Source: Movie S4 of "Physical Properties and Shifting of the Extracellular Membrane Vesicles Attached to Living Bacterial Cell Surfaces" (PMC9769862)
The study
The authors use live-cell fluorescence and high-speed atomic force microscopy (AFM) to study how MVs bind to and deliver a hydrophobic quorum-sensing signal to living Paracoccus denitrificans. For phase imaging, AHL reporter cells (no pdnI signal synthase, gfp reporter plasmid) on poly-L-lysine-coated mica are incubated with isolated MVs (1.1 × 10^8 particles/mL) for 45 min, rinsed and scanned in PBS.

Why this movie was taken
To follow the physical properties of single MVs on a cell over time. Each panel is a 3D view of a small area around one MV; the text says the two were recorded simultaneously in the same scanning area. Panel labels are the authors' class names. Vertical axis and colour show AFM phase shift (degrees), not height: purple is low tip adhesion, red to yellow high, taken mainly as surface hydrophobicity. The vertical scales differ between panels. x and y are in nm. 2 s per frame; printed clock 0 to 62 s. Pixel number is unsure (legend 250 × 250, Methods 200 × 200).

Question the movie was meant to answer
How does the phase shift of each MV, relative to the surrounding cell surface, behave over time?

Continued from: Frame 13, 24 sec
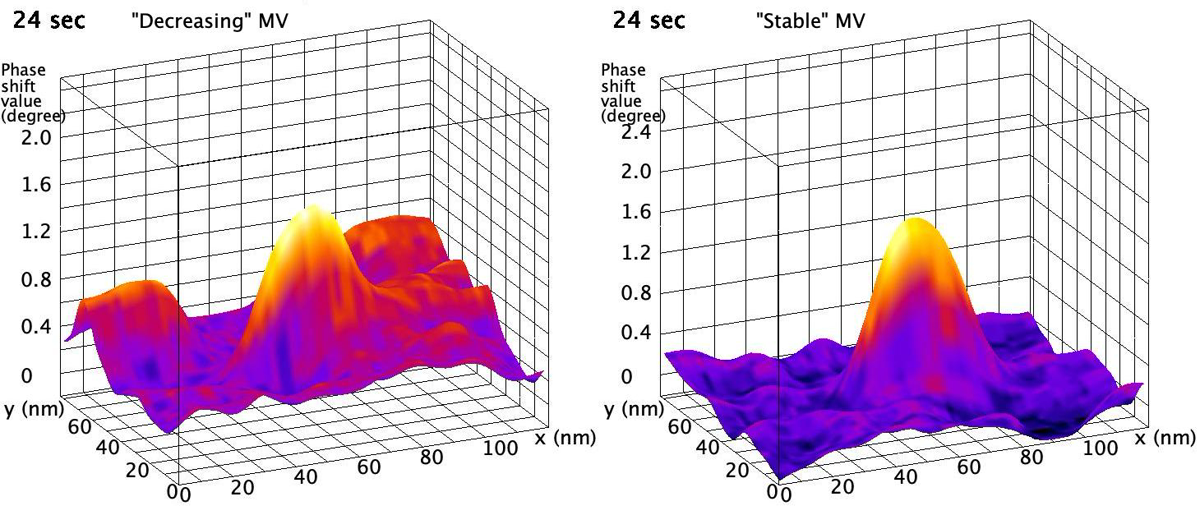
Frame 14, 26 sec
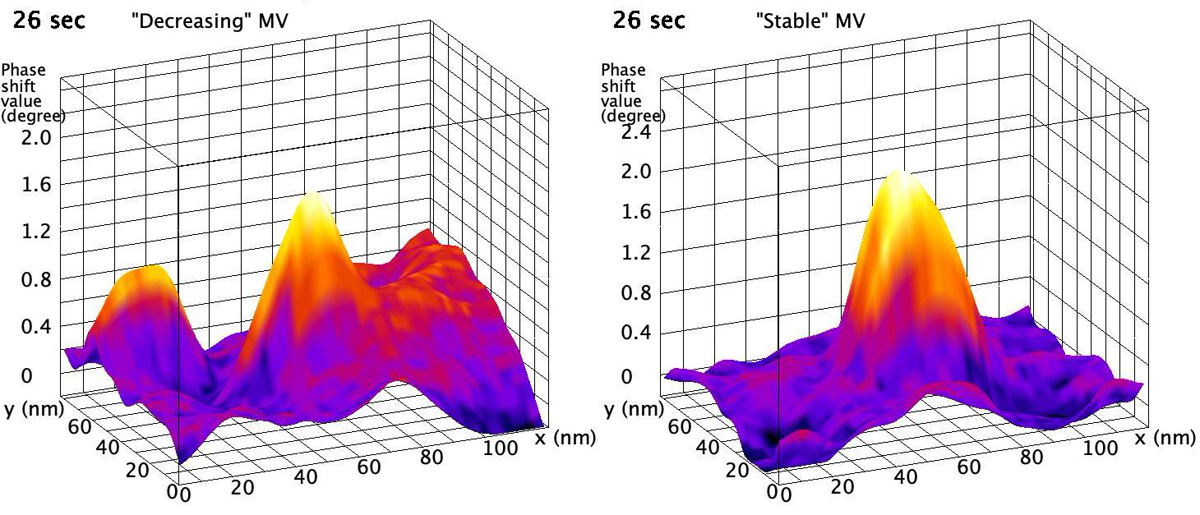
Both MVs become more adhesive, but unequally, and neither is blending into the host. The "Stable" MV gains roughly 0.4 degree in one scan, its largest jump so far, while its surround stays mostly low apart from small ridges at the near edge. Its contrast therefore grows sharply, and its losses up to 20 s now look like fluctuation rather than loss of C16-HSL or lipid. A soft vesicle deforming under the tip, with some shared change in contact, is the likeliest cause.

The "Decreasing" MV gains only about a tenth of a degree and narrows at its top. The adhesive envelope on its far flank spreads into a broad shoulder joined to the vesicle, reducing contrast there, while the envelope at the outer corner falls. Hydrophobic molecules could be redistributing within the envelope, but simple transfer from the MV should lower its signal.

The second patch is again a compact peak near a degree, separated from the MV by low envelope. Its repeated return supports a loosely held vesicle or mobile cluster.

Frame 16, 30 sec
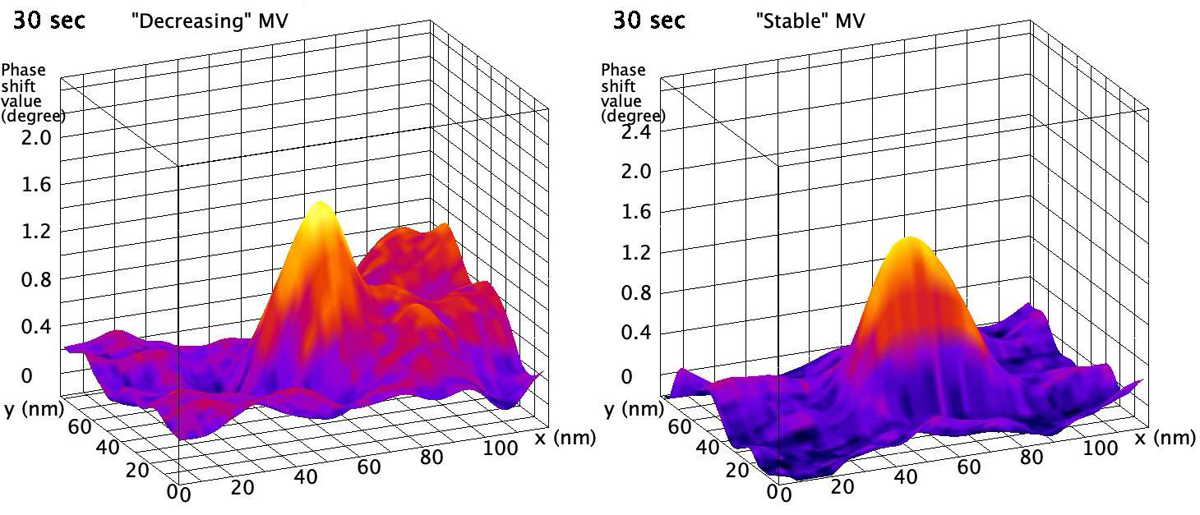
The "Stable" MV more than gives back its jump at 26 s, losing roughly half a degree by 28 s and about another tenth by 30 s, to perhaps its lowest value so far. It stays attached and distinct from a low-adhesion host envelope, whose brief small ridges at 28 s mostly subside. A fast rise and fall fits changing tip contact on a soft vesicle better than steady loss of C16-HSL or lipid, although some loss cannot be excluded.

The "Decreasing" MV loses only about a tenth of a degree and, after broadening at 28 s, narrows again, so it still shows no sustained decline. The adhesive envelope on its flank persists but splits into several bumps, consistent with mobile patches or uneven tip contact.

The second patch collapses to a low strip at the edge by 28 s and is nearly gone by 30 s. A loosely held vesicle or cluster may have moved out of the area or detached; its disappearance does not show fusion.

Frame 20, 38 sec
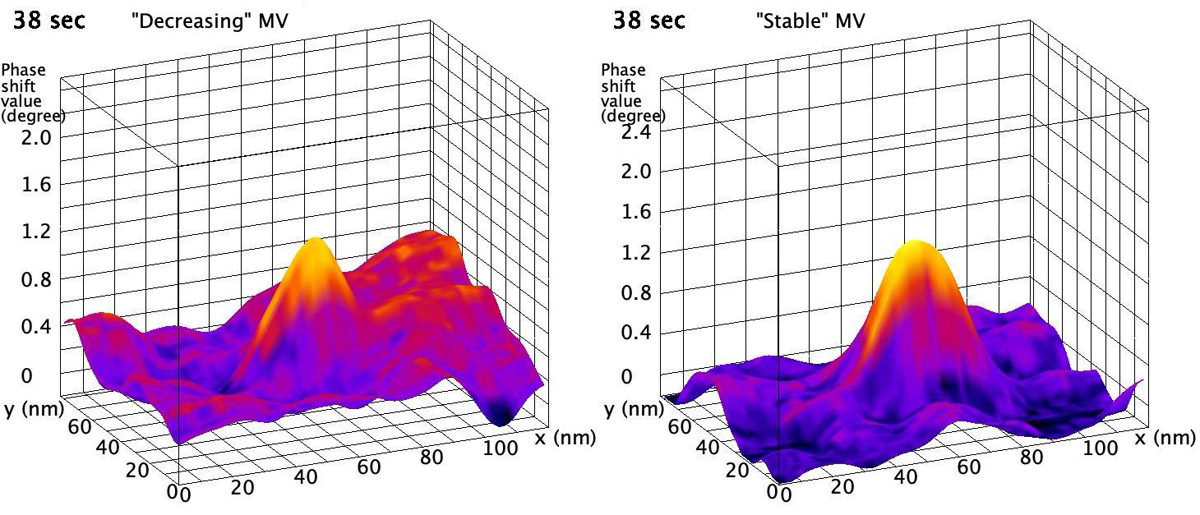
The two MVs now diverge, and the "Decreasing" MV gives its first hint of coming to resemble its host. By 32 s it loses roughly half a degree, far more than its recent swings, and barely rises above the adhesive envelope on its flank. It recovers partly at 34 s and nearly fully at 36 s, then falls again to about 0.3 degree below its 30 s level. Because it rebounds, irreversible loss of C16-HSL or lipid cannot explain the whole drop; the vesicle probably flattened or shifted under the tip, perhaps with a smaller, lasting loss beneath.

The "Stable" MV does the opposite at first, gaining about 0.4 degree at 32 s. It then gives the whole gain back in steps and by 38 s is as low as at 30 s, roughly 0.2 degree below its starting level. It still stands clearly above a low surround, so this is a low swing rather than blending. Shared tip contact cannot explain the 32 s split, although both vesicles fall between 36 and 38 s.

The far-flank envelope rises as the "Decreasing" MV collapses, as transfer might look, but subsides at 34 s. At 38 s it is again broadly adhesive, further lowering that vesicle's contrast. The compact second patch has not returned, so it may have left the area.

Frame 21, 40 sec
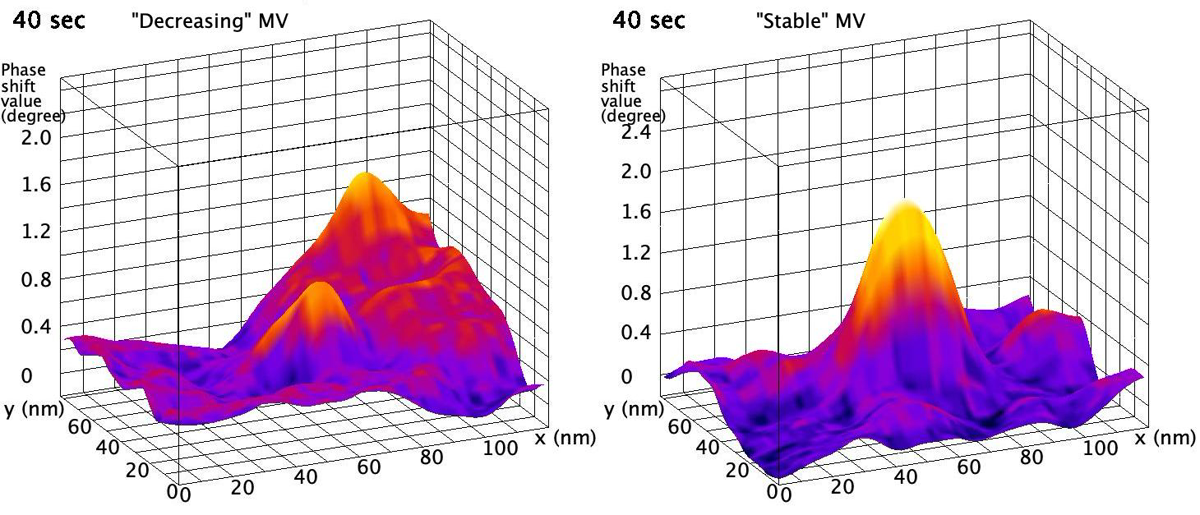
The "Decreasing" MV now stands out less from its host than from its own earlier state, because it loses adhesion while the envelope on its far flank gains. The vesicle drops roughly another 0.4 degree, probably to its lowest value so far. The far envelope rises by perhaps 0.6 degree into a distinct mound at least as adhesive as the vesicle. This second consecutive loss strengthens the hint of decline, although the 32 s collapse rebounded.

Signal or lipid passing to the host could pair a fall with a rise, but spreading material should be richest beside the vesicle, and this mound peaks tens of nanometres away across less adhesive envelope. A second vesicle sliding in, or envelope molecules clustering, fits its position better.

The "Stable" MV instead gains about 0.4 degree over a mostly low surround, despite a small new ridge at the edge. Tip contact shared by both vesicles therefore cannot explain this split, but local deformation or movement still could.

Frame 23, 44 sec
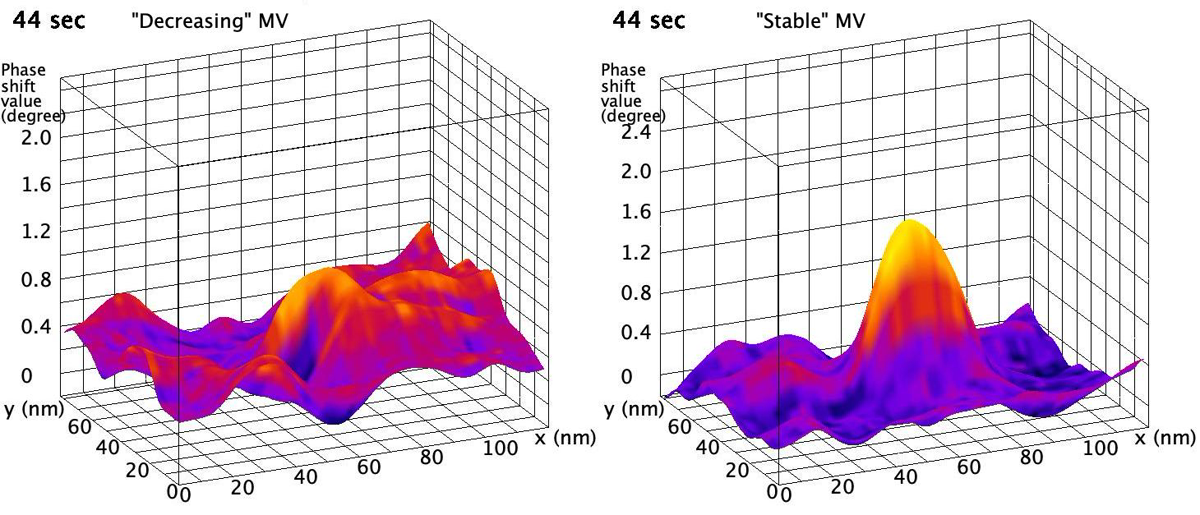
The "Decreasing" MV becomes harder to tell from its host, but through reversible swings rather than steady loss. It regains about 0.4 degree by 42 s, then gives most of that back by 44 s, ending broad and low with one flank running into moderately adhesive envelope. The rebound weakens my 40 s reading of two successive losses as a decline, although the vesicle's peaks since 32 s are mostly lower than before. A soft vesicle flattening or shifting under the tip could cause the swings, perhaps over a slower loss of hydrophobic surface material.

The far adhesive mound has gone by 42 s, so it was not a lasting deposit from the vesicle; a mobile cluster or loosely held particle fits better. By 44 s the surrounding envelope is more uneven, with new ridges and a trough, which also blurs contrast.

The "Stable" MV loses only about 0.2 degree overall and stays distinct above its mostly low surround. The contrast difference between the vesicles therefore persists, but C16-HSL transfer remains unseen.

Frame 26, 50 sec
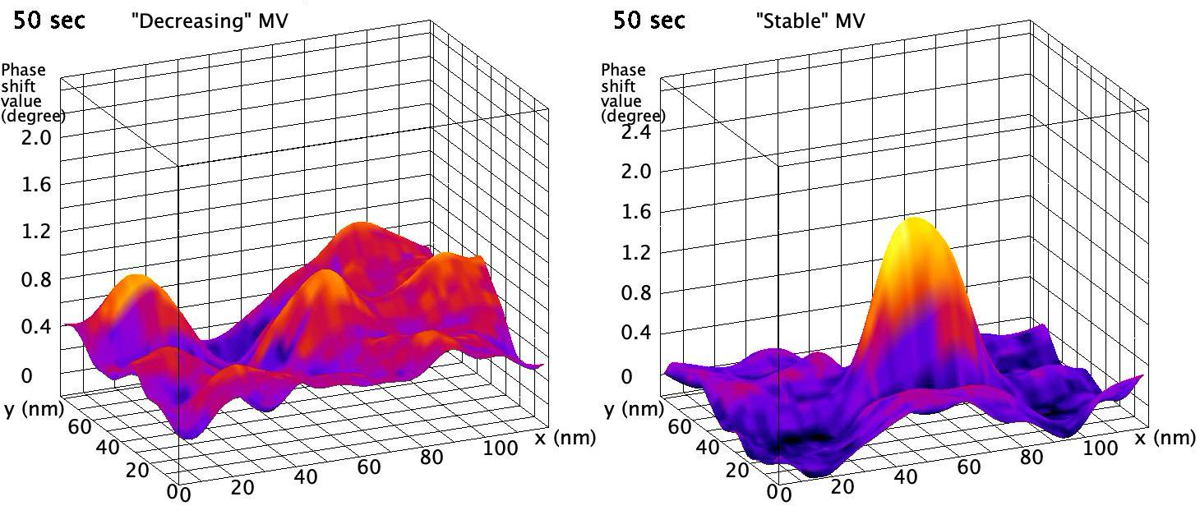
The "Decreasing" MV nearly loses its identity against the host, but this is not yet a one-way loss. At 46 s it roughly holds its peak while the plotted envelope around it is raised and a separate adhesive mound stands beside it where the second patch used to appear. At 48 s the mound is gone and the vesicle sharpens and gains about 0.3 to 0.4 degree, then gives that back by 50 s. Such a rebound shows the adhesive surface had not permanently left; a soft vesicle reshaping under the tip, perhaps above a slower loss, remains likeliest.

By 50 s two separate mounds, one on each side, are about as adhesive as the vesicle. The far mound lies near the one that vanished at 42 s. The other has come back near the second patch's old position, after some 18 s of absence and again after one missing scan. Returning to one site suggests a loosely held vesicle or cluster that the tip detects only intermittently, or a preferred binding spot. Low envelope between the mounds and the vesicle argues against material spreading directly from the MV.

The "Stable" MV gains about 0.2 degree at 46 s, then returns to its 44 s level and keeps strong contrast, despite a weak ridge at its foot. The two vesicles peak in different scans, so shared tip contact cannot explain both.

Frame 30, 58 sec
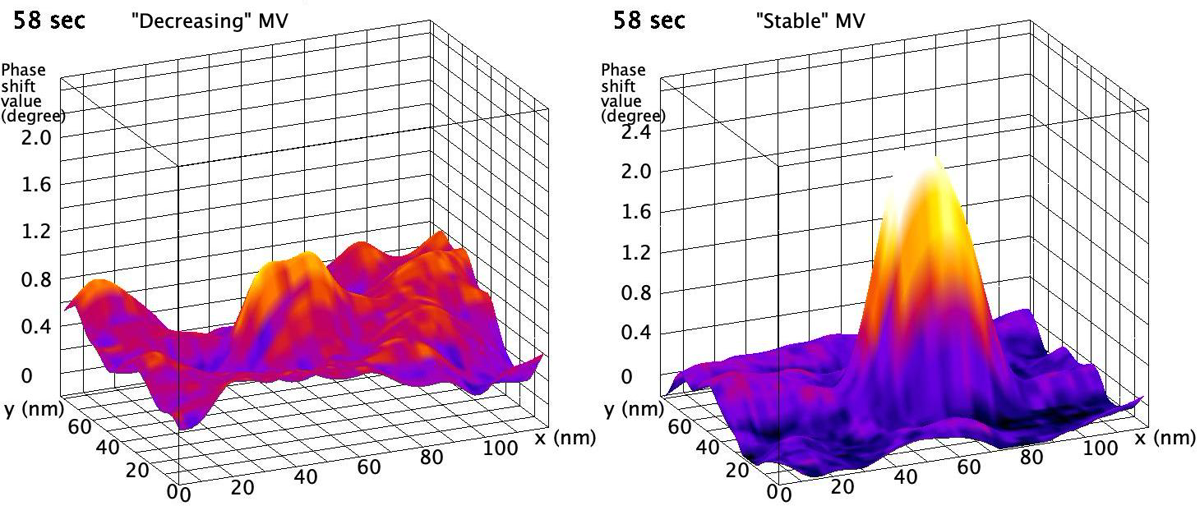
The "Decreasing" MV now repeatedly resembles its host. At 52 s and again at 56 s it flattens until it is little more adhesive than the envelope on its flank, and by 56 s the two form one broad ridge. It re-emerges by 58 s with a broad, double top, only about 0.15 degree above its 50 s level, over a surround that is itself moderately adhesive. Its contrast has thus stayed low for several scans, which suits a slow loss or mixing of hydrophobic surface molecules better than before, though flattening under the tip still explains the swings, and C16-HSL transfer remains unseen.

The two mounds vary independently. The near one, at the second patch's old site, is strong at 52 s, missing at 54 and 56 s and back weakly at 58 s, as a loosely held particle would be. The far one lies at the margin of the area, so part of its fading after 54 s is framing: the paper's wider phase map of the same scan shows a compact particle there throughout 52 to 58 s. It is therefore more likely a small bound vesicle or cluster than material spread by the MV.

The "Stable" MV gains roughly 0.6 degree, mostly between 54 and 58 s, over a low envelope. "Stable" therefore means no sustained loss, not constancy. Its intact signal argues that general tip fouling did not cause its partner's fading.

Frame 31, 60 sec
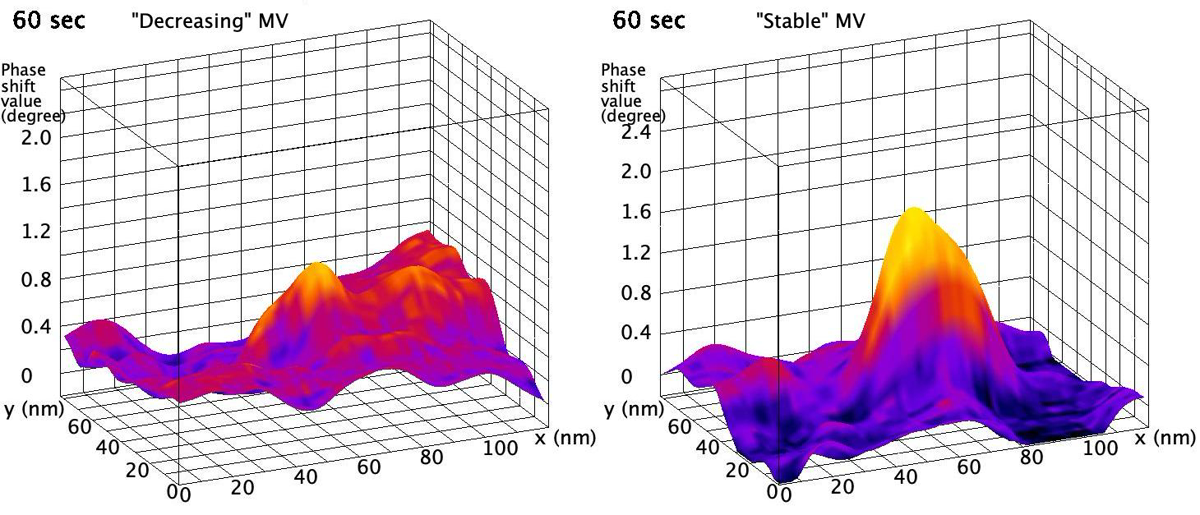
The "Stable" MV gives back most of the adhesion it gained up to 58 s, falling by roughly half a degree in one scan, yet it still stands far above a mostly low host envelope. So fast a rise and fall again suits a soft vesicle reshaping under the tip better than real gain and loss of C16-HSL or lipid. Its double top becomes one rounded summit with a sloping shoulder, which supports deformation.

The "Decreasing" MV loses only about a tenth of a degree, narrowing from two tops to one, but stays hard to tell from its host. The adhesive envelope on its flank rises by perhaps 0.3 degree into a broad shoulder nearly level with it, while the mound on its other side sinks by a similar amount. Hydrophobic molecules spreading from the vesicle could raise that flank, but it has swung this way before, so local rearrangement of the envelope or altered tip contact is at least as likely.

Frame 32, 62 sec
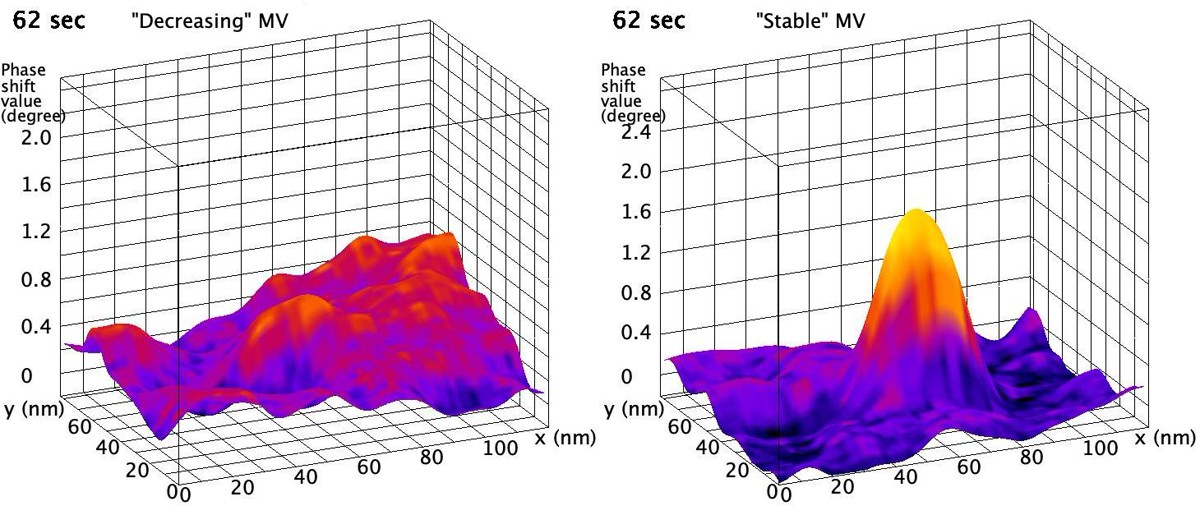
The "Decreasing" MV ends the movie almost indistinguishable from its host, while the "Stable" MV keeps its separate surface. The "Decreasing" MV loses perhaps 0.2 to 0.3 degree in this scan, part of which may be a small shift in position, and becomes a low, rounded swelling about as adhesive as the envelope nearby. The flank shoulder does not gain what the vesicle loses, so this scan gives no sign of direct transfer there, although the envelope farther behind becomes more uneven.

The "Stable" MV holds its peak near its starting level and loses its sloping shoulder, as a soft vesicle reshaping would. Only a small new ridge rises at the far corner of its surround.

Over 62 s, the "Decreasing" MV's peaks mostly fall after 32 s, through large rebounds, and its contrast shrinks. Hydrophobic surface molecules probably mix with or leave into the host, or the vesicle flattens; fusion and C16-HSL delivery remain unseen. Vesicles in one scanning area can therefore behave differently, perhaps because their composition or binding differs.

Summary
*Paracoccus denitrificans* MVs are known to carry the hydrophobic signal C16-HSL, which travels poorly through water (PMC5437348). Here two MVs already bound to a living cell are probed for surface adhesion, taken mainly as hydrophobicity, although AFM phase also responds to elasticity (PMC10037094). At 0 s each peaks at roughly 1.7 degrees, above a host envelope mostly within a few tenths of zero, apart from a more adhesive region beside the "Decreasing" MV.

Until about 30 s both MVs fluctuate but stay distinct. At 32 s the "Decreasing" MV nearly merges with its surround, then recovers by 36 s. It is low again at 40 s, flattens at 52 and 56 s, and by 62 s, near 0.8 degree, is little more adhesive than nearby envelope. The "Stable" MV swings between about 1.5 and 2.2 degrees but ends near its starting level. Mixing or loss of hydrophobic surface molecules probably contributes to the fading, but flattening or displacement of the vesicle remains possible.

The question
The movie answers this partly. Relative to the host envelope, the "Decreasing" MV keeps strong contrast at 0, 12 and 22 s, shows reduced contrast at 40 s, and almost none at 62 s. Its path is irregular, with large rebounds. Most of the loss is the vesicle's own fall, with a smaller part from a plotted envelope that sits higher late in the movie. The "Stable" MV keeps strong contrast in all five frames, so the two diverge within one scanning area, which argues against general tip fouling. Differences in vesicle composition could contribute, since MVs from one *P. denitrificans* culture are known to vary in physical properties (PMC10037094). Peaks read from a 3D view are approximate, and two vesicles cannot show how common each behaviour is. Fusion, C16-HSL transfer and the gene response are not visible.

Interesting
First, a compact adhesive patch appears near the "Decreasing" MV at 14 s, comes and goes until 26 s, and reappears near the same site at 46 s, 50 to 52 s and weakly at 58 s. A second mound, at 40 s and again from about 50 s, lies on the other side. Both are separate compact spots in the paper's wider phase map of the same scan, so loosely tethered vesicles or clusters fit better than brief tip contamination or material spread from the MV. I am fairly sure they are separate objects but not what they are. Simultaneous height images and labelled MVs could identify them.

Second, the fading MV lies at the margin of a broad adhesive zone that covers one end of the cell in that wider map, and near the cell's outline, whose low-phase rim comes close at 20 to 22 s and withdraws at 24 s. Such a setting might favour lipid mixing, or change how the tip meets the vesicle; the zone is too large to be residue from one vesicle. With one example, confidence is low. Mapping many MVs by position, and the same cells before MV addition, would test whether local envelope predicts fate.

Third, until about 30 s the two MVs tend to rise and fall together, then they diverge, and the collapse at 32 s reverses. Another bright particle on the same cell does not follow their early swings, so tip contact shared by the whole scan is not a full explanation; reshaping of soft membranes is another. I am fairly sure of the swings but unsure of their cause. Varying tapping force while recording height and phase, with rigid particles and signal-free MVs as controls, would help separate mechanics from composition.

